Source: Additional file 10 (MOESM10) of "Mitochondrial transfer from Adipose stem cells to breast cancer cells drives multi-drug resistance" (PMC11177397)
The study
The authors ask whether adipose stem cells pass mitochondria to breast cancer cells and what this does to the recipients. In one approach, MitoCeption, mitochondria isolated from adipose stem cells are added to cultured cancer cells.

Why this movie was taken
It appears to belong to the digital holographic microscopy (HoloMonitor M4) assay of cells with or without MitoCeption, then given doxorubicin, in normal oxygen or chemically induced hypoxia (cobalt chloride). The cells are probably MDA-MB-231 (doxorubicin 1 µM), but MCF-7 (2 µM) cannot be excluded; which arm is shown is not stated. Single tilted 3D view, no fluorescent marker. Colour gives the instrument's height reading, from pale and pink (low) through dark blue to cyan and white (high), -1.3 to 13.2 µm. Scale bar 100 µm. Methods: one image per hour for 24 h; the movie has 26 frames and no printed clock.

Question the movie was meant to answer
How do cell number, the area covered by cells, and cell shape and height behave over the recording?

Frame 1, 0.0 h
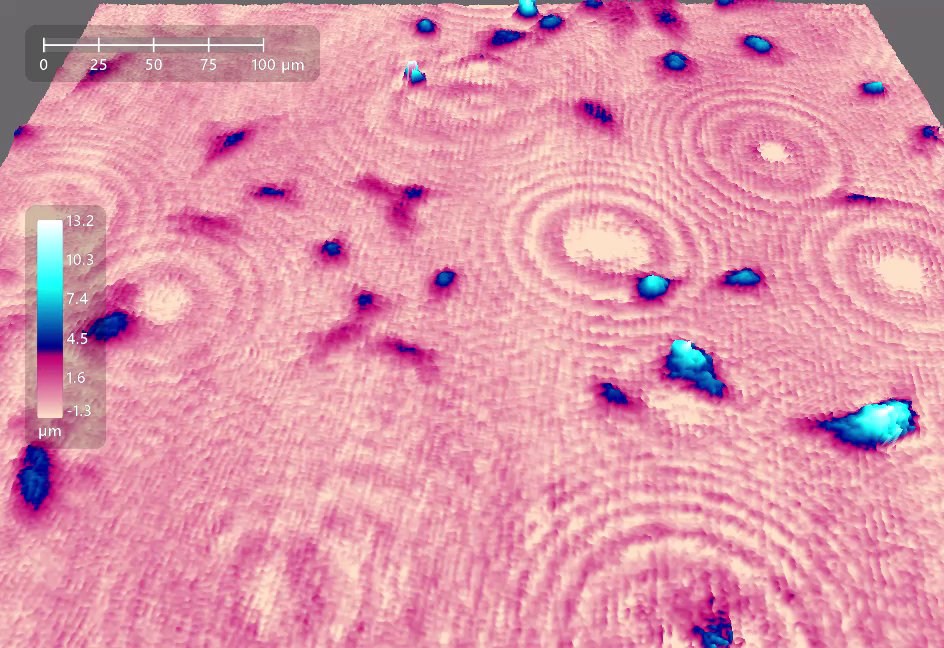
These are human breast cancer cells, probably MDA-MB-231, growing as separate adherent cells on plastic. Each cell's height reflects a balance: integrin adhesions and actin-driven protrusions spread it thin, while cortical actomyosin tension, or loss of adhesion, rounds it up. The contrast is the phase delay of light through the cell, converted to thickness, so denser cytoplasm can also read as taller. Doxorubicin poisons topoisomerase II and breaks DNA; in such cells this commonly leads to cell-cycle arrest, with flattening and enlargement, or to death, with shrinkage and detachment. The study asks whether mitochondria donated by adipose stem cells alter that outcome, perhaps by supplying ATP for repair or drug efflux, but neither the mitochondria nor the treatment arm can be identified here.

At the start the culture is sparse, with roughly thirty cells and most of the substrate bare. Many cells are small and compact, about 4–7 µm high, while a few lie thin and elongated or branched, as attached, spread cells do. Two larger bodies rise past 10 µm, one with a tapered end; they could be big single cells, recent divisions or small clusters. Rounded cells could be weakly attached, mitotic or stressed, and one frame cannot separate these. The concentric rings are diffraction, probably from out-of-focus floating material, not cell structures.

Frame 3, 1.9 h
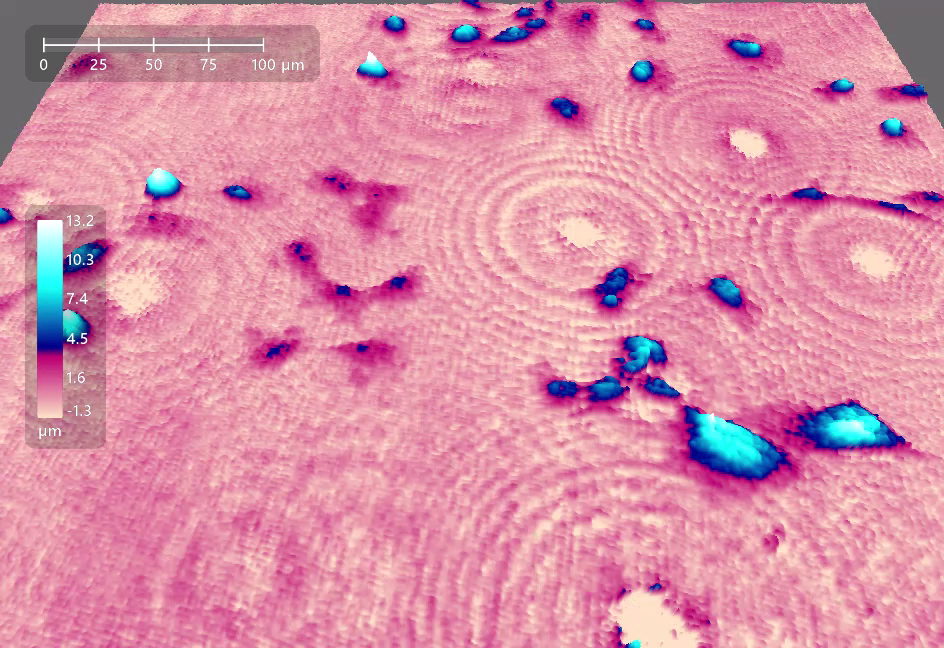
The cells remain motile and keep remodelling their adhesions and cortex, with no clear wave of detachment or shrinkage. The large tapered cell rounds up to the top of the height scale at about 1 h, then spreads again by 1.9 h, with a second large cell beside it. A division could explain that pair, but a large cell was already entering from the edge at 1 h, so transient rounding plus immigration fits better.

A stronger division candidate is the small domed cell nearby: it is replaced by two similar bodies at 1 h, which look lower and touch by 1.9 h. In mitosis, cortical actomyosin and osmotic swelling round the cell, and the daughters then re-spread. The neighbouring tall body separates into several pieces, supporting a cluster rather than one big cell.

Elsewhere some cells thin and touch through fine processes, while an elongated cell has probably moved and rounded past 10 µm. If doxorubicin is present, this is early: cells already in mitosis can finish before damage-induced arrest shows.

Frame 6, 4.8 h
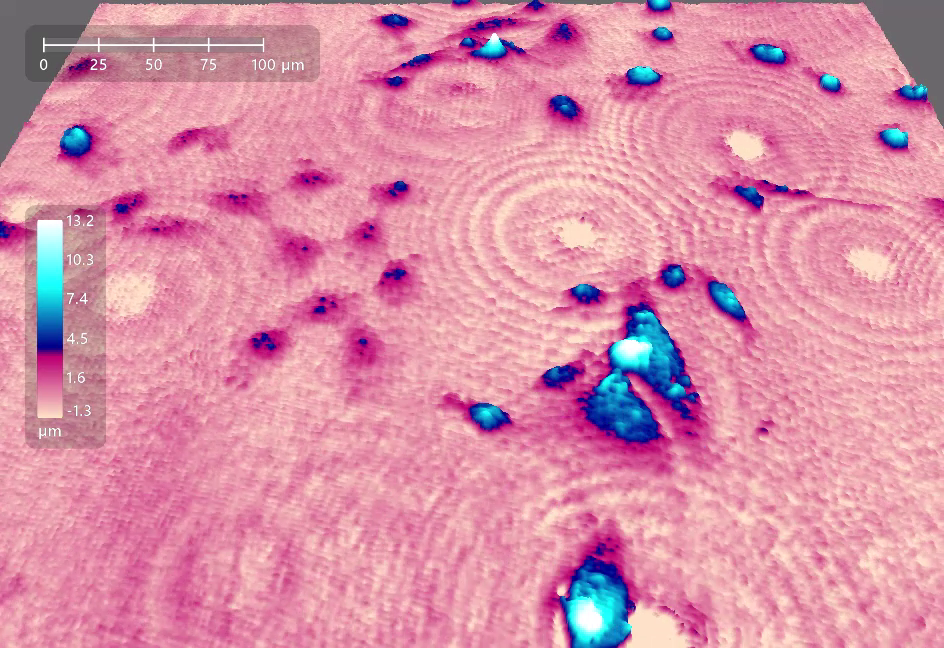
Cells are still dividing, and this interval contains the clearest mitosis so far. The isolated domed cell at the left was a low spread cell at 0 h, and had rounded to about 13 µm by 1.9 h; it becomes a two-lobed body near 7 µm at 2.9 h. Its lobes separate by 3.8 h and lie below 5 µm and apart at 4.8 h. That sequence fits cytokinesis: an actomyosin ring pinches the rounded cell, then the daughters rebuild adhesions and spread. At the far side a second tall body also lowers, becomes two-lobed at 3.8 h and gives two low cells by 4.8 h. Two bodies were already seen there at 1.0 h, so touching cells parting is as likely as division.

The large cells migrate and crowd together. The neighbouring pair probably shifts toward the small cluster, although hourly sampling leaves identities uncertain. By 4.8 h two broad, wedge-shaped cells flank a rounded body near 13 µm, which could be mitotic, loosely attached or dying, while two smaller cells have come off the cluster's left side, one close by and one farther out. Another large cell is entering at the near edge, so local gains in covered area partly reflect immigration. The thin cells at the left stay attached, with no widespread loss; any drug-induced arrest is not yet evident.

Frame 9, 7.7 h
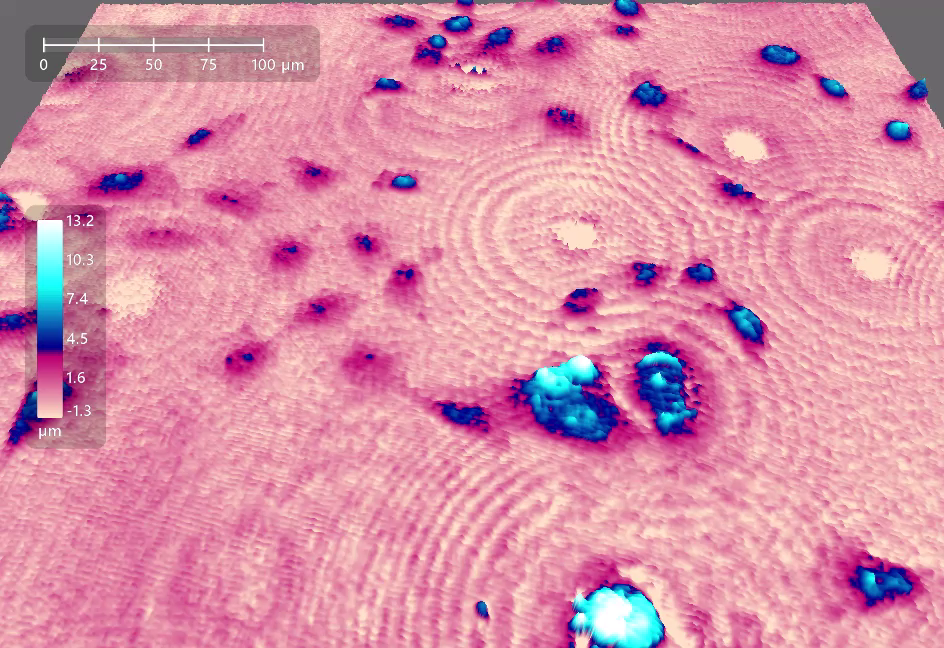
The cells keep exchanging contacts by crawling and re-spreading, with little sign of lasting junctions between them. In the large-cell cluster, a second tall body appears beside the first at 5.8 h, just as the nearer of the two small cells to its left is lost from view; the farther one stays visible. The nearer cell may have rejoined and rounded, although division of the tall body is possible. At 6.7 h only one tall body with a lower lobe is seen, now between the large cells, and by 7.7 h two rounded bodies sit against or over one large cell, while the other has separated. Such rounded cells are probably weakly attached to the plastic; persistence for hours without shrinking argues against rapid death.

Proliferation probably continues: above the cluster, a small cell that had risen to about 7 µm at 4.8 h flattens, then two similar bodies occupy its place at 6.7 h and move apart. No fully rounded stage was caught, and one body could have slipped out from the large cell's edge, so this is a probable division only. The tall clump at the far edge also resolves into lower, separate cells, consistent with scattering.

Large cells cross the boundaries. The near-edge cell is gone at 5.8 h and a very tall one appears there at 7.7 h, while a newcomer at the right edge flattens within an hour. Thin cells persist, so no drug-induced collapse is evident.

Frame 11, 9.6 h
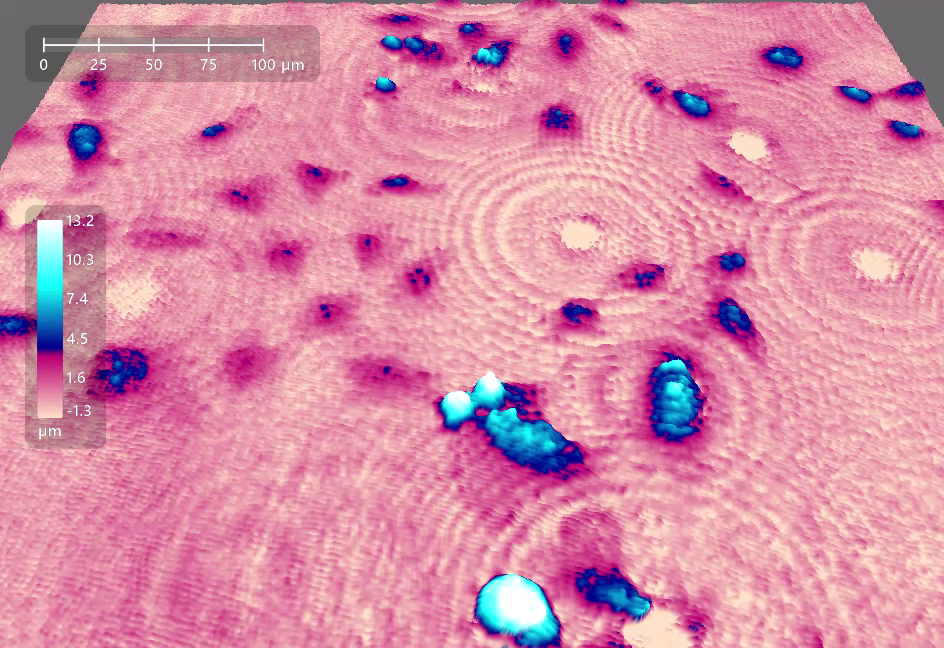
The cells are mainly migrating and changing shape in this interval, with no clear new division. In the large-cell cluster, the two rounded bodies probably shift together by 8.6 h and stand beside the large cell by 9.6 h, still close together and near 13 µm. The large cell stretches out away from them. This favours separate, loosely attached cells over lobes of one cell, although the small low neighbour reached the cluster at 8.6 h and could have rounded into one of them. Their persistence still argues against rapid lysis, but not against stress or delayed death.

The neighbouring large cell hardly moves and changes little: its ragged outline becomes smoother and slightly narrower, while its peak stays near 10 µm, so its adhesion and cortical tension are near balance. Other cells shift that balance more. One entering from the left edge flattens. At the near edge, the tall cell comes fully into view still rounded, and a second large cell probably crawls toward it, tens of micrometres per hour. The thin cells mostly stay attached, so no general drug-induced loss is evident.

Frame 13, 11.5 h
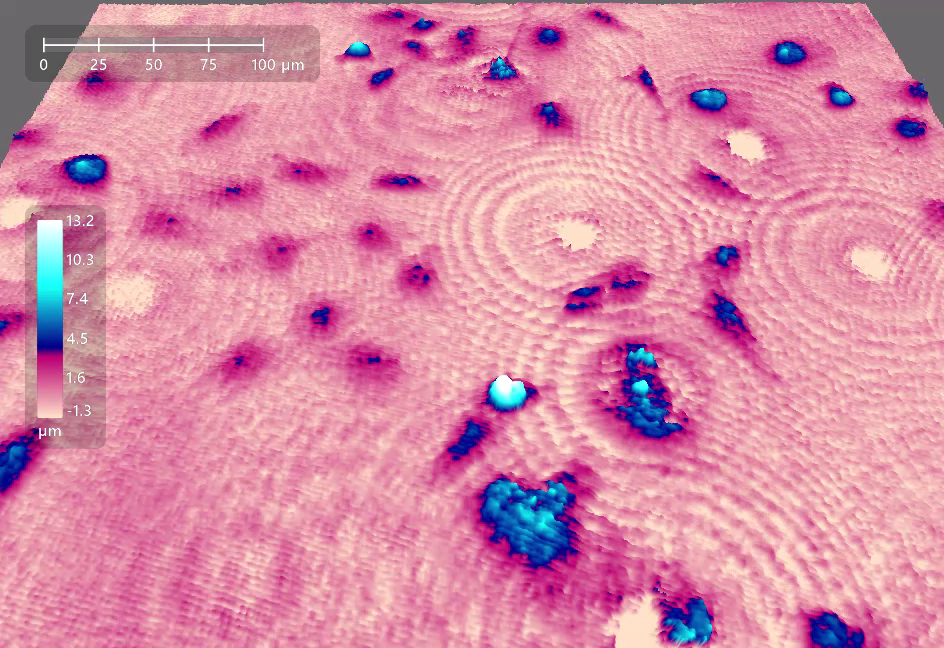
The cells loosen their contacts, and at least one loosely attached cell may have recovered its adhesion. In the large-cell cluster, the two rounded bodies become one tall body with a low tail by 10.6 h, and the tail is a separate, thin elongated cell by 11.5 h. One rounded cell has probably re-spread, which would favour temporary weak adhesion over death. However, the remaining body has two peaks, so both could still be there, with the low cell being their former neighbour.

The large cell crawls away from them and broadens, while the adjacent one becomes ragged and slightly lower. Above them, a small cell gives way to two slender parallel bodies, a possible division, although no mitotic rounding was caught.

The tallest near-edge cell is gone by 10.6 h. It may have detached or left the field, so its loss cannot be scored as death. A broad cell at the left is also crawling out. The thin cells persist, without general shrinkage.

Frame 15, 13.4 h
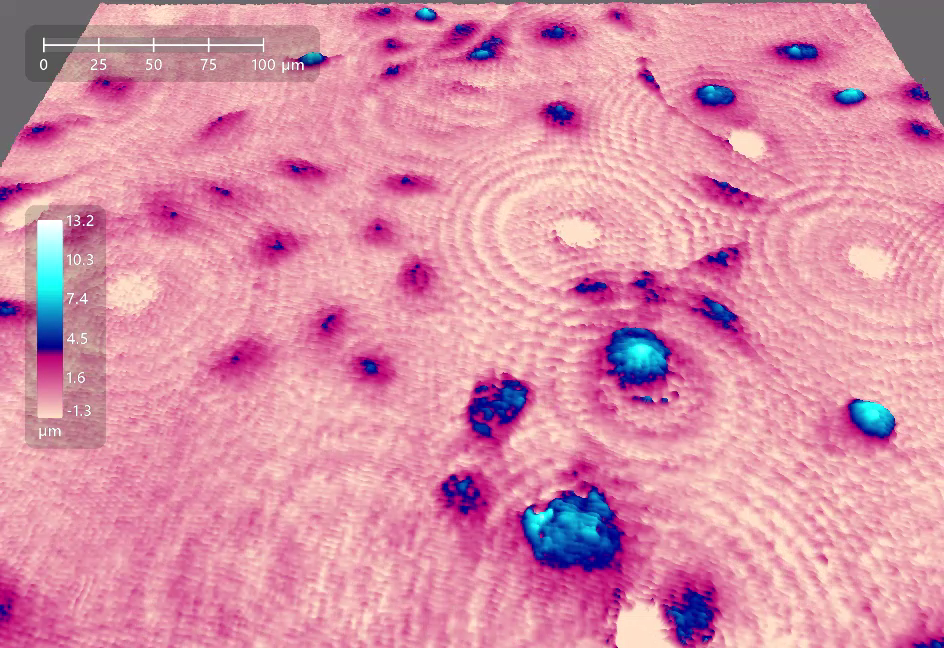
The rounded cell material in the large-cell cluster has rebuilt its adhesions, so long-lasting rounding here was reversible rather than terminal. Its two-peaked body first resolves into a shorter dome beside a spread cell, then by 13.4 h only a broad, ragged cell about 4–6 µm high remains. Two cells spreading in turn, perhaps overlapping at the end, fits best; one cell flattening gradually or a late division is possible.

The neighbouring ragged cell does the opposite. Its cortex probably contracts as it draws in its near end, leaving a shrinking remnant, and it gathers into a dome near 9 µm. That could be mitotic rounding, retraction or early stress.

The slender parallel pair above now reads as one body, weakening the division I suggested at 11.5 h. Other cells still cross the boundaries: one enters low from the right and rounds up, while the broad left-edge cell leaves. Thin cells persist, so widespread drug killing is still not evident.

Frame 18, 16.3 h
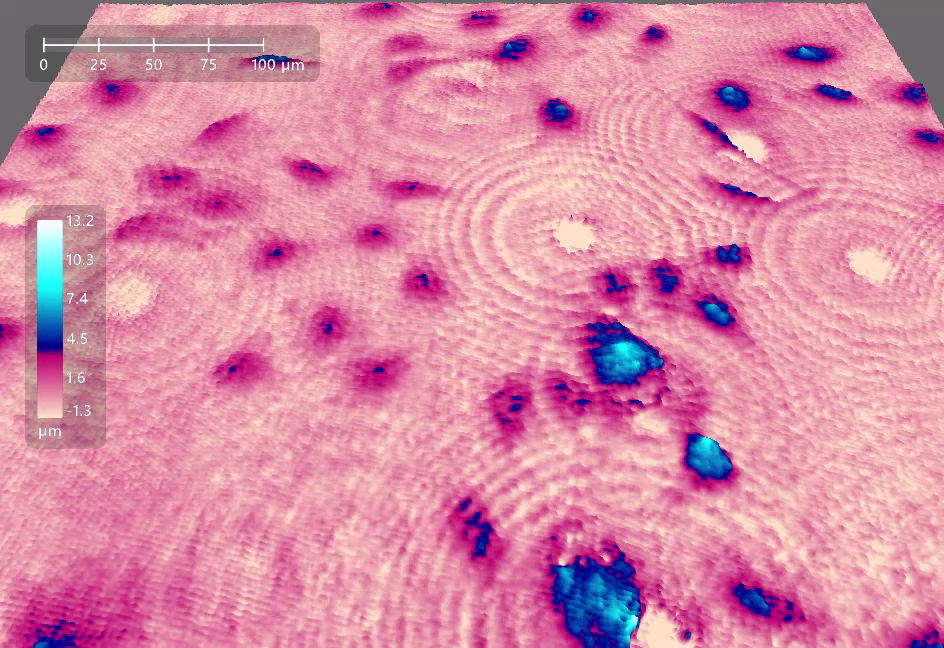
The cells are mostly re-spreading and crawling apart, with no convincing mitosis. The low, ragged cell material left of the domed cell draws out by 14.4 h into two thin bodies, which then separate. No mitotic rounding precedes this, so two overlapping cells coming apart, as I suspected at 13.4 h, fits better than a new division.

The domed cell does not divide in three hours; it becomes angular and its peak sinks from about 10 to 8.5 µm. This weakens mitotic rounding and favours temporary cortical contraction. The rounded cell on the right covers roughly 40–60 µm in each of the first two hours, gains an angular base by 15.4 h, then stalls, probably as new adhesions take hold, though passive drift could have helped move it. The largest cell crawls some 30 µm toward the near edge without a steady change in height, so it moves while staying well attached.

Several compact cells farther back lose height. Doxorubicin-induced flattening is possible, but ordinary spreading looks the same. The thin cells remain attached, without widespread collapse.

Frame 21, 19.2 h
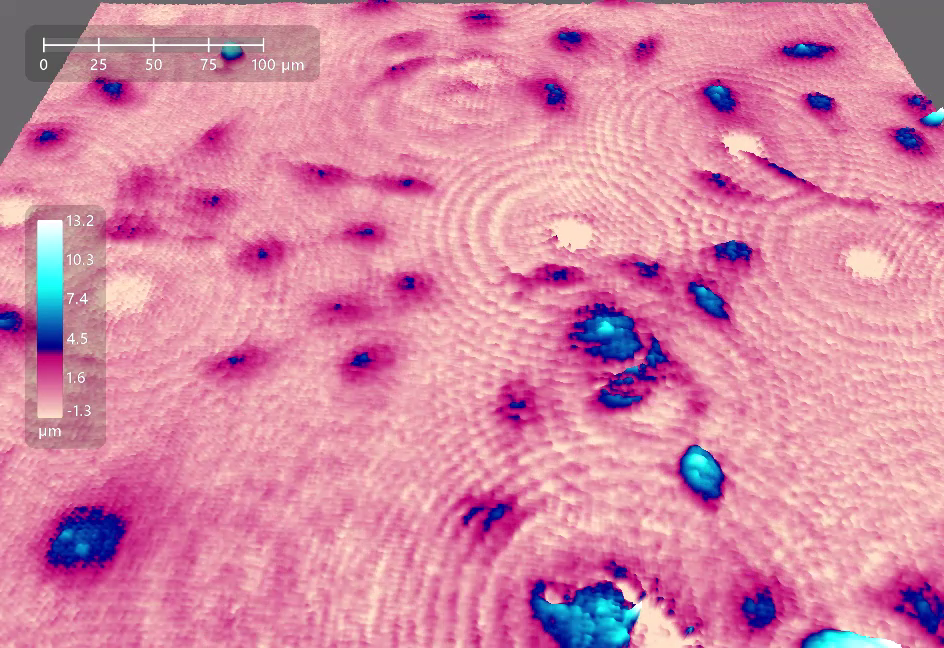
The cells keep swapping neighbours by crawling and retracting, still without a convincing division. The domed cell stretches out at 17.3 h while low cell material moves beneath it, and its footprint grows from about 1,100 to 1,600 µm². By 19.2 h the dome stands apart, and the strand on its flank runs to a thicker, ragged neighbour, so this probably was a second cell's overlapping edge, or a trailing tail that pulled free. Actomyosin contraction and adhesion release at the rear would produce either.

My earlier reading that the rounded cell on the right was anchoring was premature: it loses its angular base by 17.3 h, then lengthens to an oval by 19.2 h. It moves little and does not shrink, so rapid death is unlikely.

Near the far edge at the left, a flat elongated cell rounds up by 18.2 h and stays tall. This appears to be the cell that crawled out of the far cluster as a dome about 10 µm high at 11.5 h and then flattened, so it is rounding a second time; repeated loosening or cortical contraction fits at least as well as mitosis. Large cells crawl in at the near edge, again inflating covered area. The thin cells persist, so widespread drug killing remains unseen.

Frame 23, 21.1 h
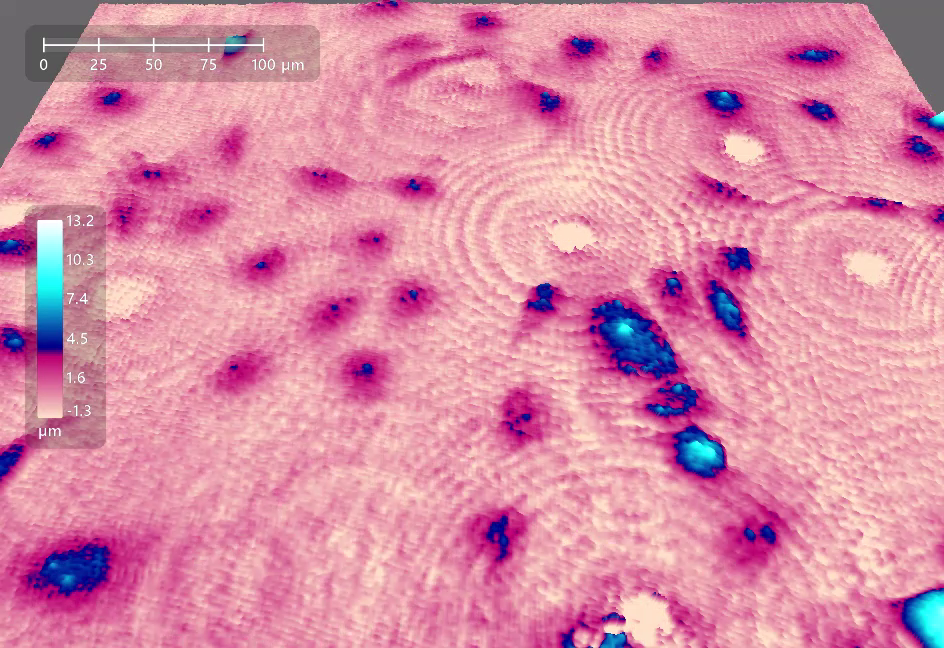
The cells are mainly migrating and re-spreading, with no convincing division. The domed cell lengthens to a broad oval aimed at its ragged neighbour while keeping its peak. The flanking strand disappears by 21.1 h as the neighbour gathers into a smaller body beside it. Withdrawal of an overlapping edge fits, although the domed cell may have spread over it.

The oval cell on the right crawls toward these two, lowering at first, then regaining height near 10 µm above a ragged, thin margin. That margin suggests renewed adhesion, and the changing height argues against steady decline.

Near the right edge, a slender cell's thick part, probably holding the nucleus, advances along its length in both hourly steps as its rear shortens: mesenchymal-type crawling.

Large cells again leave and enter at the borders. Nearby, a smaller cell spreads thin with two peaks inside one body; two nuclei are possible but unresolved. The rounded cell at the far left lowers and lengthens without visible daughters, weakening the mitosis candidate. Thin cells persist, so widespread killing remains unseen.

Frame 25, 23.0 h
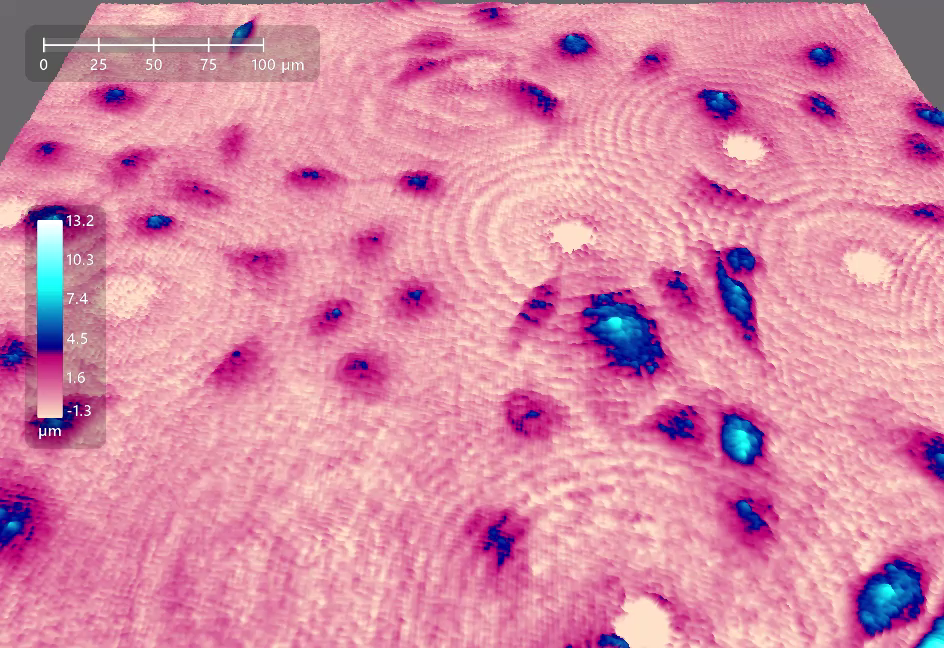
The cells break contacts again, mostly by crawling apart. The oval cell touches its ragged neighbour at 22.1 h; by 23.0 h a clear gap separates them, while the neighbour spreads flatter. The domed cell also loses its point toward them and broadens, keeping its peak. Weak or short-lived cell–cell adhesion, overcome by traction on the substrate, would explain this.

The two-peaked cell gathers into one thicker body without dividing, so its peaks now look more like uneven thickness than separating nuclei, although binucleation remains possible. At the near right, one very tall body is replaced by a broad, lower cell beside a tall one cut off by the border. The broad cell is itself cut by the near border at 22.1 h and fully in view an hour later, so immigration is the simplest reading; late division or overlapping cells parting remain possible. A thin cell at the left gathers to about 6 µm, perhaps early rounding.

Border crossing continues both ways. The last clear mitosis was near 4 h and the last probable one near 6.7 h, compatible with drug arrest but also with this small sample; widespread detachment remains unseen.

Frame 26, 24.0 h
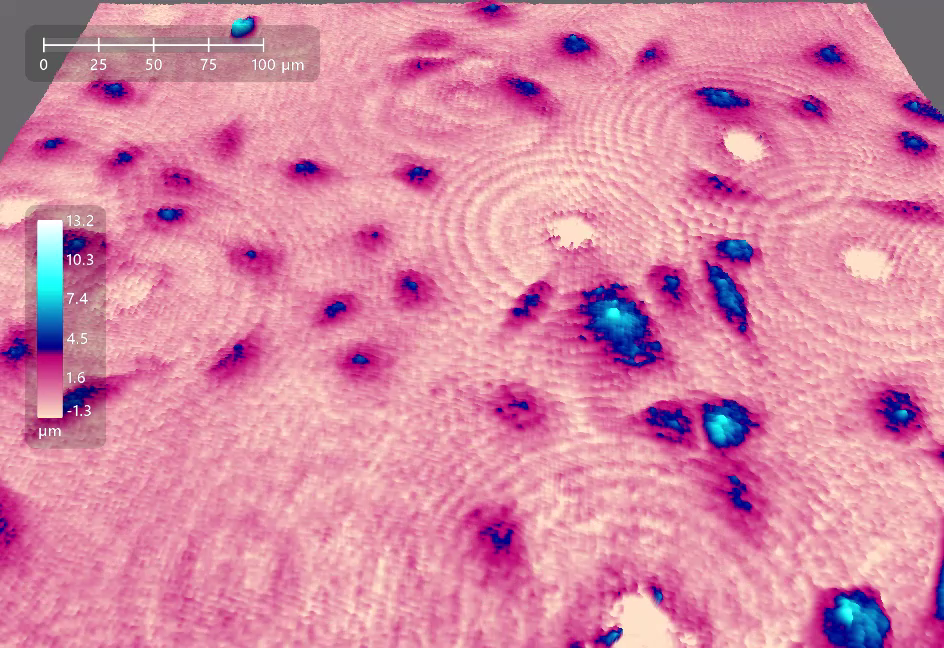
The cells end the recording attached and motile, still exchanging adhesion for cortical tension. The oval cell keeps a peak near 9 µm but extends a low, ragged margin on the side away from its neighbour, as new protrusions would. That supports re-spreading rather than dying. The cell nearest the viewer from this pair lowers and lengthens, while the slender cell farther back parts from its compact partner, another short-lived contact.

The far-left cell that rounded at 18.2 h and then grew slender shortens again and rises to about 9 µm. Several rounds of this without visible daughters argue against mitosis and for repeated cortical contraction or loosening from the plastic. One cell crawls fully in from the right as others leave.

By rough count, about thirty cells have become just over forty, from early divisions plus immigration. Division slowed or went undetected after about 7 h, but without the treatment arm, I can't attribute this to doxorubicin or test any mitochondrial rescue. Mass killing did not occur within 24 h; delayed death remains possible.

